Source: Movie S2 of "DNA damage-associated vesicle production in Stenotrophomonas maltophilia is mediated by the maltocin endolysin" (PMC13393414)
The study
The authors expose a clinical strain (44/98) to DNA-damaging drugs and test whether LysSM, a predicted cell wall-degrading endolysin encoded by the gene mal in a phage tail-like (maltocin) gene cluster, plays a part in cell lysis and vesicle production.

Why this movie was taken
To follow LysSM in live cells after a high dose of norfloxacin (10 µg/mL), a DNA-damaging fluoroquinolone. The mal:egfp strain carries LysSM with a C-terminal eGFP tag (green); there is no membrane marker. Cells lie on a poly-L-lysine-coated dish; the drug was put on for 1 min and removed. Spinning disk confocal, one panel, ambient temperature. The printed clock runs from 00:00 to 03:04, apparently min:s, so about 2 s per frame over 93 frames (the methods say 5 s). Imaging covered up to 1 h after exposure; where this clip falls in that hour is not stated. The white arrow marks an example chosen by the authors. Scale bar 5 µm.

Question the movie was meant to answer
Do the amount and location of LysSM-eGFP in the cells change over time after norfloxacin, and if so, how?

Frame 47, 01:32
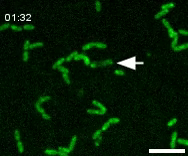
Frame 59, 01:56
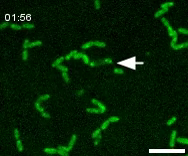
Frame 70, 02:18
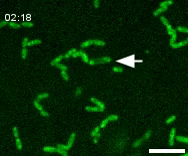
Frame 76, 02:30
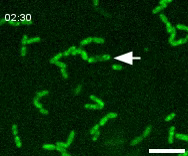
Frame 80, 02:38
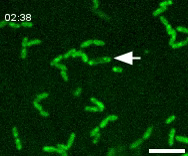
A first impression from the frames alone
A LysSM-poor but rod-shaped cell gains LysSM-eGFP while bright neighbours fade. Seen: the arrowed cell is much dimmer than its chain neighbours, stays a broad rod (about 0.8 against 0.65 µm in the notes) and brightens from about 01:10. Its pole and body end 60-75% above their level just after the 00:08 display step, while the brightest neighbours lose about a third. It neither bursts nor rounds up. Knowledge: released phage and pyocin endolysins usually destroy rod shape quickly. Inference: a cell with a depleted or permeabilised interior may keep a rod wall and slowly take up or retain LysSM at its envelope, a slow alternative to explosive lysis. Slow settling into focus, maturation of existing eGFP, and display changes that lift all dim objects are live alternatives. Other dim objects also rise, so the excess specific to this cell is modest.

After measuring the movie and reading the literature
A dim cell brightens; polar buildup already reported
One very dim but rod-shaped bacterium brightened while most bright neighbours faded, but the paper already shows this cell as an example of its cell-wall-cutting protein appearing at the poles, and the movie cannot tell new protein from a small change of focus.

No control in these files can separate new protein, bleaching and a change of focus, so what follows on cause is inference.

The observation holds for the one arrowed cell. It starts far dimmer than its neighbours, keeps its width, and brightens mainly after frame 36. After drift and background correction its right pole goes from 59 to 92 and its body from 31 to 55, while chain neighbours fall to 0.65-0.76 of their early level. The display is unstable, but pixels elsewhere with the same starting level end far lower.

It is less special than it looks. Of 32 other stationary pieces, 4 end above their early level, and 5 gain more than 20% from mid to late. The greatest overall gain belongs to a sub-cellular speck, x1.62, against x1.57 and x1.43 for the two arrowed pieces. Late levels follow early ones with slopes of 0.48 here and 0.51 in Movie S1, in 32 and 61 pieces, and this is not measurement noise. Against that line the main arrowed piece is not significant (p=0.085); the left-end piece is (p=0.003), though it may include a neighbour's pole. The line is barely tested at low levels: apart from the arrowed cell, only one C-shaped cell and the speck start below 90.

My preferred reading is a low-LysSM cell in which added eGFP outweighs bleaching, with the polar accumulation the authors describe. The speck counts against synthesis as a necessary cause. Focus is a strong rival: other objects enter the plane in this clip. One narrows as it brightens and the arrowed cell does not, but that is a single control, and a flat rod could shift unseen.

The ghost idea has no direct support. No rim is resolved, no bursting source was seen, and filling from the medium could not exceed the medium without binding. Membrane state is untested. A lasting rod shape does not decide it: the pyocin endolysin causes rapid rounding, but lambda ghosts mostly remain rods.

The paper already uses this cell: the legend says the arrow marks one example of polar foci appearing, and the text treats such spots as possible precursors of lysis. Fig 13 shows polar foci with intact outer-membrane outlines. Fig 8 and both parts of Material S7 show membrane tags, not LysSM. Polar accumulation before lysis is known for tailocins in P. protegens. What is left is a measurement: the published example gains while most neighbours lose, so such movies need bleaching and focus controls.

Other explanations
1) Small axial movement or focus change, about 30%. FOR: at least two objects enter the plane in this clip, one going from peak 8 to 76, another at lower right from 2 to 123; the non-cell speck rises as much as the arrowed cell. AGAINST: the one landing object measured narrows from about 5.0 to 4.3 px, the arrowed cell stays 5.6-5.8 px (n=1 control); Perfect Focus was on. A flat-lying rod could shift without changing width.
2) Display or compression alone, about 10%. FOR: step at frame 5, climbing background, non-cell speck rising. AGAINST: matched pixels differ; only 4 of 32 other pieces rise overall. Against this reading's rejection: on the all-piece line the main arrowed piece is not significant (p=0.085).
3) Permeabilised rod-shaped ghost taking up LysSM at its envelope, about 6%. FOR: faint, broad rod; about 29% of norfloxacin-treated wild-type cells are membrane-damaged in a separate flow assay. AGAINST: no rim resolved, no bursting source seen, and free filling from the medium cannot exceed the medium without binding. No dye, so membrane state is untested. Keeping a rod shape is not diagnostic: lambda ghosts stay mostly rod-shaped.
Remainder, about 9%: mixtures or unknown.

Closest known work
Nearest: PMC13393414 (source, opened): same cell, same appearance of polar LysSM foci. Left as new: only the measurement that this cell gains while most neighbours lose.
PMC7815802 (opened): P. protegens R-tailocin sheath fusions move from mid-cell to poles and form foci before lysis; differs in protein, hours-long timing, and observed lysis.
PMC8609362 (opened): a pyocin transcriptional reporter rises in single P. aeruginosa cells before explosive lysis, heterogeneous; no endolysin location.
PMC4834629 (opened): pyocin endolysin drives rapid rounding and explosion; contrast case.
PMC10865782 (opened): lambda holin-GFP polar rafts about 100 s before lysis; ghosts mostly rod-shaped; holin tagged, lysis seen.
PMC4353708 (not opened, search abstract only): heterogeneous colicin operon expression in single cells.

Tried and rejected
A single tone curve as whole cause: rejected by matched pixels. Regression to the mean from measurement noise: rejected with independent odd and even frames. Pure proportional fading: worse than affine in both movies. Sharpening while settling: not seen in the arrowed cell. Envelope rim: none resolved. Rise unique to this cell: rejected; a speck rises as much, and others gain mid to late. My first draft labelled the two fitted pieces 'pole' and 'body'; they are the left end and the right pole plus body. An early overlay mask removed some bright cell pixels; checks use a stricter one.

